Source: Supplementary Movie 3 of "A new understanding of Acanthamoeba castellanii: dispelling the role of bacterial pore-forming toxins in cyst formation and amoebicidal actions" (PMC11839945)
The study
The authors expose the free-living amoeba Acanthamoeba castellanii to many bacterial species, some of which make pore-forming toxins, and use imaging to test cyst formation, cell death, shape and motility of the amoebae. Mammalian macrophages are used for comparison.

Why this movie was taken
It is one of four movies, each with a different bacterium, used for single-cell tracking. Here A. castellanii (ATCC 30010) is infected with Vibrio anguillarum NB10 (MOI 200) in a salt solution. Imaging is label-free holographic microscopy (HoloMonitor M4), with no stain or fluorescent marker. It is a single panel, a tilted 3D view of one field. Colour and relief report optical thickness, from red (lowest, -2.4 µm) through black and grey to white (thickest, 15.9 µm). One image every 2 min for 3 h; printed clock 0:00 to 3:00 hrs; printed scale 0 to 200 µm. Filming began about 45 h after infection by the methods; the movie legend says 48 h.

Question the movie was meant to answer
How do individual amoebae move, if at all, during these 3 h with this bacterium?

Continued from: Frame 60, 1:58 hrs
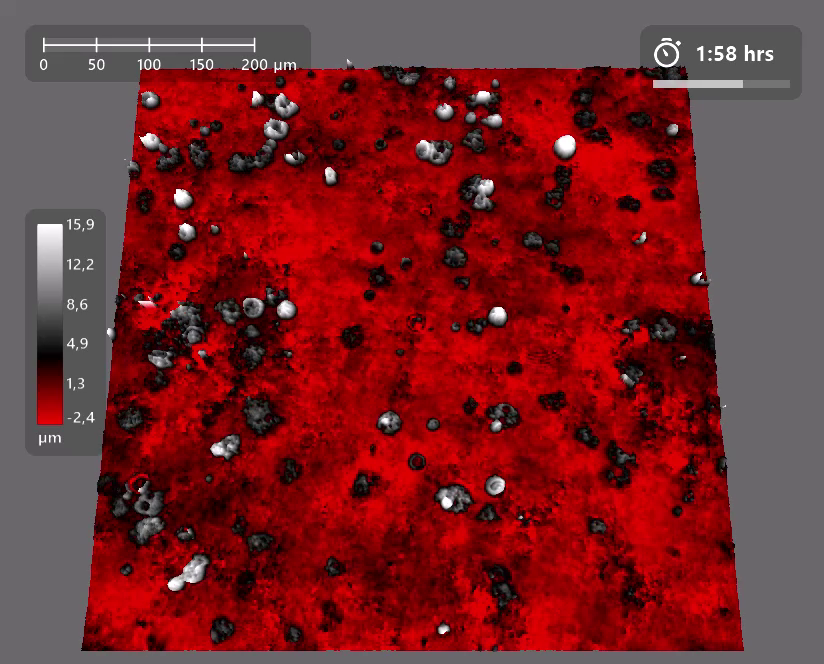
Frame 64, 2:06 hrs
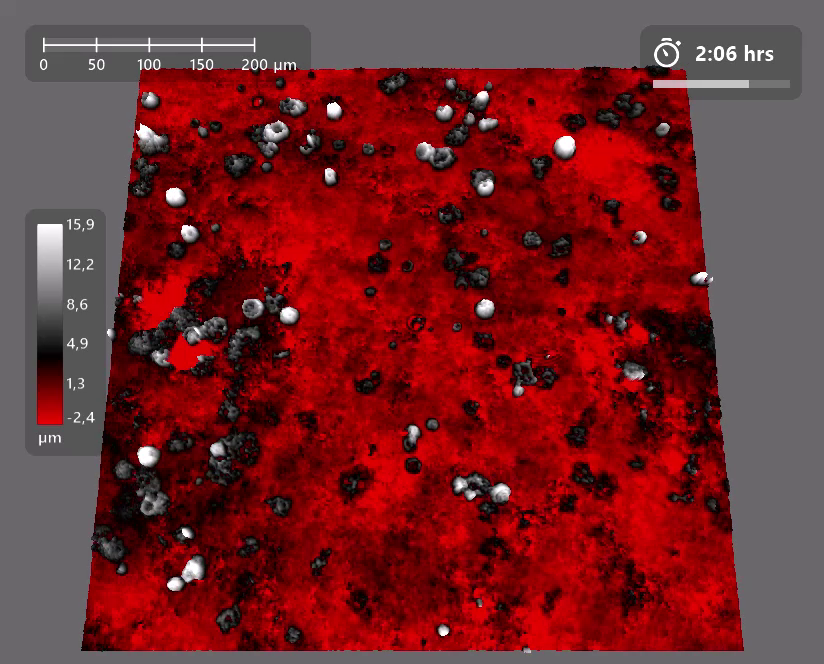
The amoebae keep crawling at much the same pace, so the motility machinery still works after 2 h of filming. The clearest case is the amoeba that left the lower-centre cluster, now right of centre, which travels steadily for about 45 µm, reshaping as it goes, with its small thick body still trailing at the rear at 2:06. A load kept in the same place for more than 40 minutes is stably linked; its place at the rim fits adhesion better than completed uptake, though a thick part of the same cell is possible.

In the left half, the apparent merged mass resolves into a thick body and a low lobe from 2:00, which weakens my suggestion of engulfment. A broad low amoeba then joins them after crawling roughly 40 µm.

Near the left edge, a low amoeba leaves the group while a thick round cell shifts about 25 µm, mostly between 2:02 and 2:04. Low amoebae press against its rear side during the move, so a push is likely, though crawling is possible. The spiky mass in the left cluster at 2:04 vanishes by 2:06, as expected of phase error. The ring-shaped body and its companion remain immobile.

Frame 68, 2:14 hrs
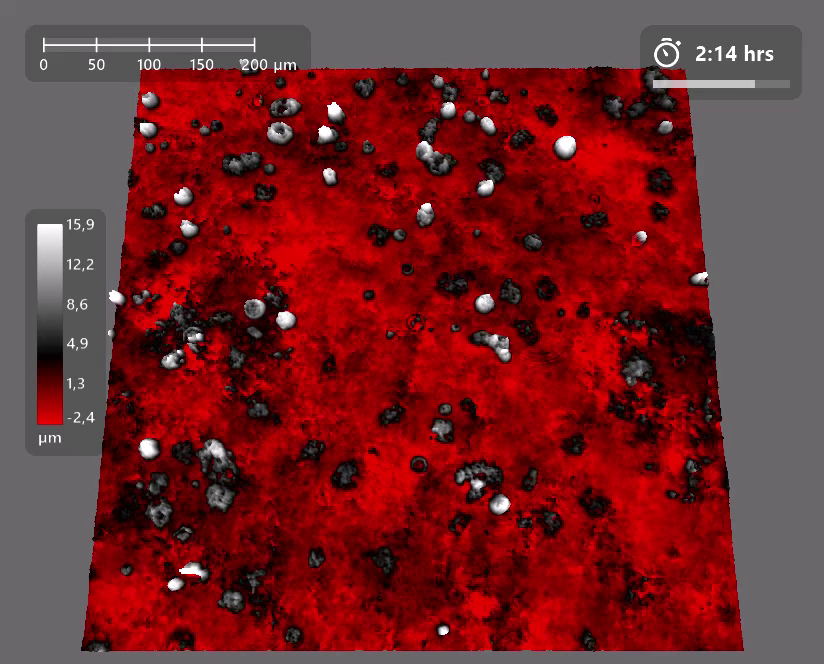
The crawling amoebae can apparently move while carrying a load. The amoeba right of centre keeps travelling toward the far edge, and its small thick body follows at the trailing end for some 35–40 µm over 8 minutes, until they form a chain with another low cell at 2:12–2:14. Sustained towing at roughly ordinary crawling speed supports adhesion at the rear of a polarized cell, although a thick tail of the same cell remains possible.

In the lower centre, a broad amoeba reshapes into an arch around the group's small thick body by 2:10–2:14. This could be a phagocytic cup, but adhesion or overlap would look the same and closure is not seen. The adjacent large round cell slips about 10 µm away, perhaps pushed.

The amoeba that once circled the mid-field thick cell, and later ran as a long cell toward the near edge, now travels another 25–30 µm to the side toward the lower-centre group. It carries a thick spot at 2:06 that spreads into a compact body by 2:14. No separate particle is left behind, so this spot is probably contracted cytoplasm, unlike the distinct body towed by the other amoeba. The ring-shaped body and its companion stay immobile.

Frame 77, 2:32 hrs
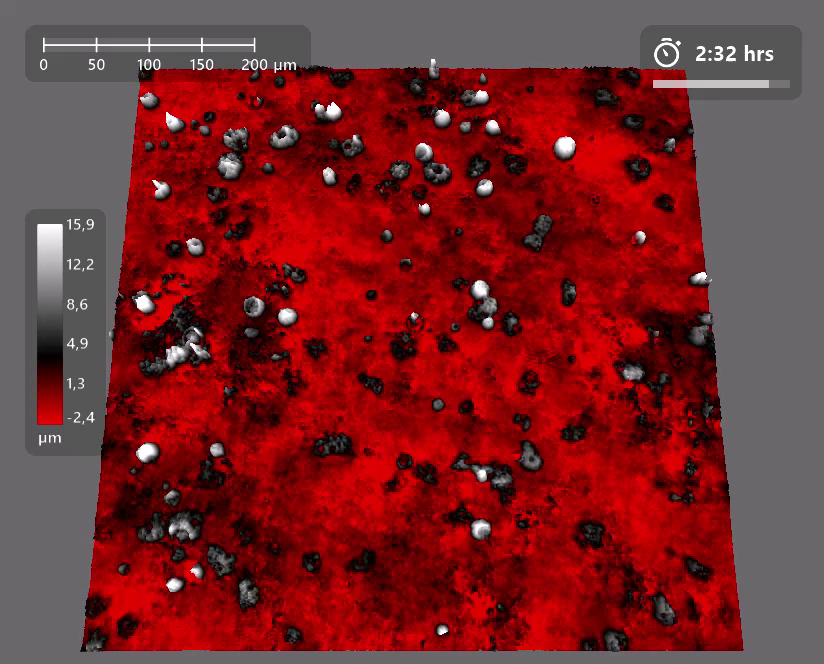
The amoebae are still crawling, and this interval favours contact without capture. In the lower centre, the arch around the small thick body opens into separate low cells while the body remains between them, so my possible phagocytic cup did not visibly close. In the lower left, a low amoeba leaves a compact round body behind by 2:20. Another low amoeba reaches the mid-field ring by 2:24, stays until at least 2:28 and departs by 2:32, with the ring still in place. The body's brief height gain there is probably overlap or phase error.

Some thick cells also move. The large round cell beside the lower-centre cluster shifts gradually by about 25–30 µm, so slow crawling now seems as likely as the push I suggested. Two thick neighbours in the upper left separate in different directions, which argues against drift and mature cysts. Right of mid-field, two low cells converge into a dumbbell by 2:32; their approach rules against division. The ring-shaped body and its companion remain immobile.

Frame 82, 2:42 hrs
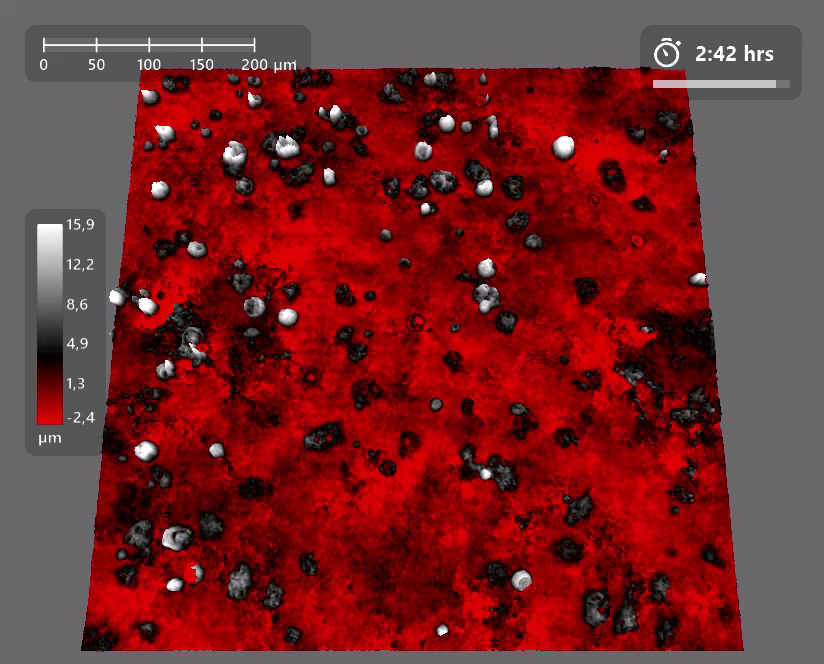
The large round cell beside the lower-centre cluster moves steadily away toward the near edge, roughly 50–60 µm in 10 minutes, without visibly spreading, but it does not travel alone. A low amoeba keeps pace against its rear side in every frame from 2:32 to 2:42. The round cell may therefore be pushed, which a loosely attached cyst or dead cell could also undergo; the two crawling together is possible. Its slower solo movement early in the movie still makes a living, compact trophozoite likely. Another low amoeba, passing the same cluster on its way from mid-field, covers a similar distance, while the small thick body stays behind between two others.

Contacts remain temporary. The dumbbell right of mid-field holds until 2:40 and has parted by 2:42, consistent with weak adhesion. In the mid-field group, the thick round cell, which held its place for nearly 2 h, is displaced some 20 µm toward the far edge with the load-carrying amoeba close against its rear, again as if pushed. In the upper left, one of the two ring-like cells that had parted meets a different neighbour and forms one mass, by overlap or compaction; fusion is not shown. The ring-shaped body and its companion stay immobile, their viability still unresolved.

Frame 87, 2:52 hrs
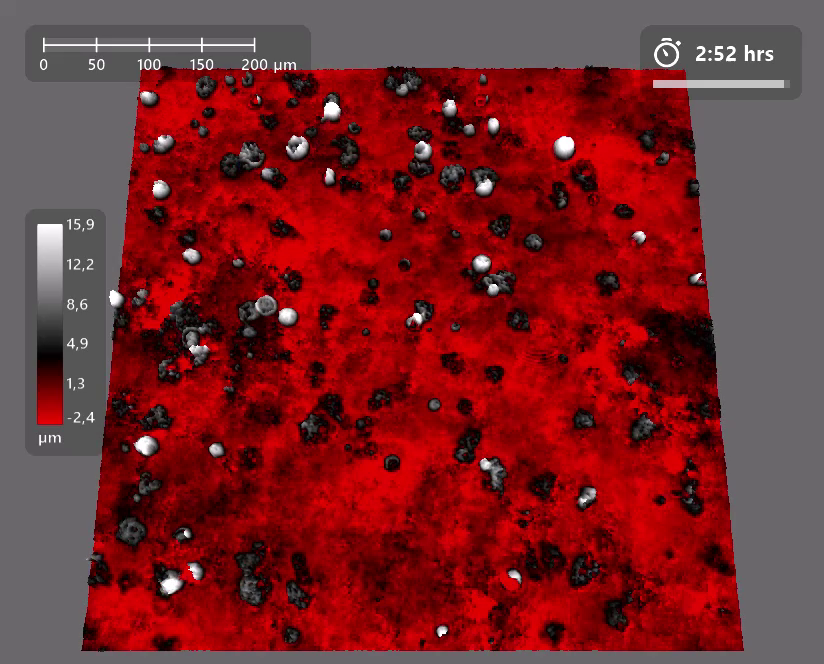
The crawling amoebae still work as before, and the large round cell stops when its companion leaves. The low amoeba behind it moves past and away from 2:44, and the round cell then stays within about 10 µm of one spot. Motion that ends as contact ends supports a push, although an independent pause is possible. Its partial dropout at 2:52 is probably phase error.

The ring-shaped body left of centre moves again, about 10 µm toward its still companion between 2:50 and 2:52, just as a low amoeba reaches its far side. A push is likeliest, so this does not prove viability.

In the lower centre, one amoeba lets go of the trio by 2:50 while the other stays on the small thick body, again adhesion without capture. In mid-field, a low amoeba crawls to the ring by 2:50; the ring had already looked thick at 2:46, so contact did not cause that height. An upper-left thick body turns lower and ragged at 2:46 and remains so, probably a rounded trophozoite spreading.

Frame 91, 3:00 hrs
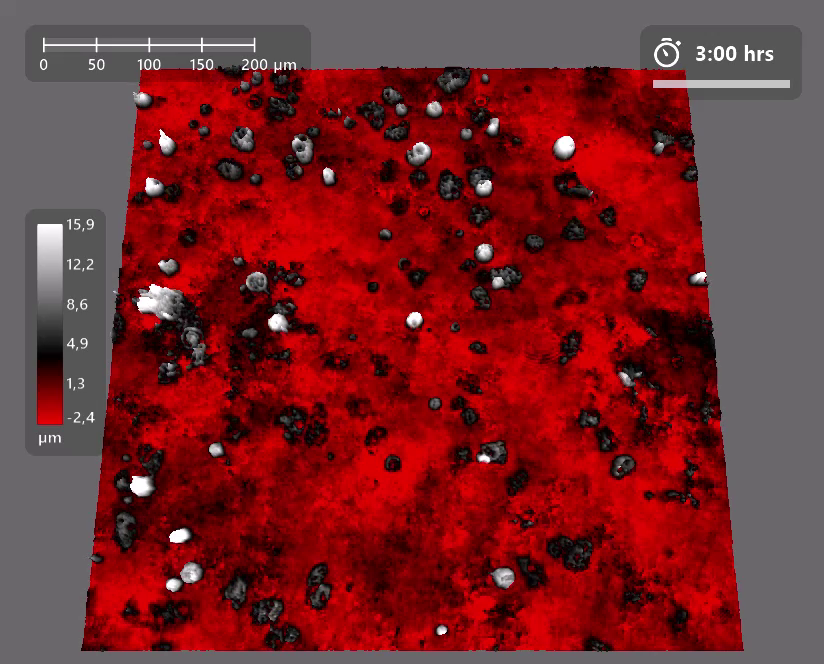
The population ends the 3 h still crawling, so motility persists in many amoebae in this field, though no uninfected control here shows whether it is slowed. From the mid-field ring, a low amoeba travels steadily about 50 µm in 8 minutes to the thick group on its right. The ring stays in place and regains full height at 3:00, again pointing to phase failure.

Crawling amoebae also seem to move their rounded neighbours. The ring-shaped body left of centre slides about 25 µm away from its companion, mostly by 2:56, with a low amoeba pressed between them; when that amoeba reaches the companion, the companion shifts about 10 µm. Both had moved little for most of the movie, so pushing or dragging is likely and their viability stays open. In the lower left, a compact cell shifts some 35 µm, mostly after 2:56, as a low amoeba closes in behind it and stays in contact. This too could be a push, so it does not tell a living rounded cell from a cyst.

In the lower centre, the last amoeba moves around the small thick body while keeping contact, consistent with adhesion; uptake was never shown.

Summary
Acanthamoeba trophozoites crawl by actin-driven protrusion and actomyosin contraction, which need ATP and a membrane that holds ion gradients. After about two days with V. anguillarum, many amoebae in this field still do this. From 0:00 to 3:00 low, ragged cells reshape and travel in independent directions, the quickest covering 35–60 µm in 8–12 minutes, with no slowing. They touch, cluster and part repeatedly, as around the small thick body in the lower centre (0:26, 1:14, 1:32, 2:14). The possible phagocytic cup there at 2:14 opened by 2:32, so uptake was never shown. Compact cells are mixed: two crawl slowly without a neighbour in contact for part of 0:26–0:44, one low amoeba compacted and moved on (1:22–1:42), some stay almost fixed, and several move only when a crawling amoeba touches them. The apparent disappearance of all cells at 1:02 was optical failure, because they were back at 1:04. I saw no convincing lysis, division or cyst formation, but label-free optical thickness cannot exclude them.

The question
The movie answers this clearly for whether and how individual amoebae move, and only partly for what the bacterium does. They crawl as single cells, reshaping, pausing, changing course and making temporary contacts. One amoeba, followed from 0:26 to 3:00, covers roughly 700 µm at 4–5 µm/min: it circles the mid-field thick cell, leaves it about 1:30 and ends about 240 µm from its start. Among the larger low cells, the median net displacement is about 14 µm per 10 minutes and about a third exceed 20 µm, probably an underestimate because fast cells are easily lost. The thickest bodies have a median near 1 µm. Movement in different directions beside fixed bodies rules out drift. In the companion movies, the same measure gives about 16 µm with E. coli, 13 µm with B. thuringiensis and 5 µm with R. eutropha, so these amoebae are not unusually slow. One field per bacterium and no uninfected movie mean I cannot call this motility normal, slowed or stimulated. Acanthamoeba elsewhere has been reported at about 12 µm/min (PMC8398851), but strains and sampling intervals differ.

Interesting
First, crawling amoebae seem to push rounded neighbours. The largest thick body, fixed for nearly an hour, slid about 25–30 µm once a low amoeba touched it (0:56–1:04), then stayed put. A compact round cell ran 50–60 µm at 2:32–2:42 with a low amoeba against its rear, and stopped when that amoeba left. The ring-shaped body and its companion did the same at 2:50–3:00. The link between contact and movement is clear, the pushing is inferred. It matters because a displaced round cell may look motile in tracking while being a cyst or dead. Actin imaging with a cellulose-binding cyst-wall stain, such as calcofluor white, would separate the cases.

Second, one amoeba carried a small thick body at its rear from about 1:08 to 3:00, over roughly 350 µm. The small thick body in the lower centre also shifted with its neighbours, by some 60 µm between 1:20 and 2:24. This could mean adhesion of dead cells, cysts or bacterial clumps to the rear of a polarized cell. The joint movement is clear, but the "load" may be part of the cell. Labelled bacteria and a membrane dye would help.

Third, some thick bodies, including one at the near edge and some in the lower left, stayed almost fixed from 0:00 to 3:00 while neighbours crawled. They could be dead, dormant or resting. Their immobility is clear, their state unknown. Viability and cyst-wall stains, then washing into fresh medium, would separate these.

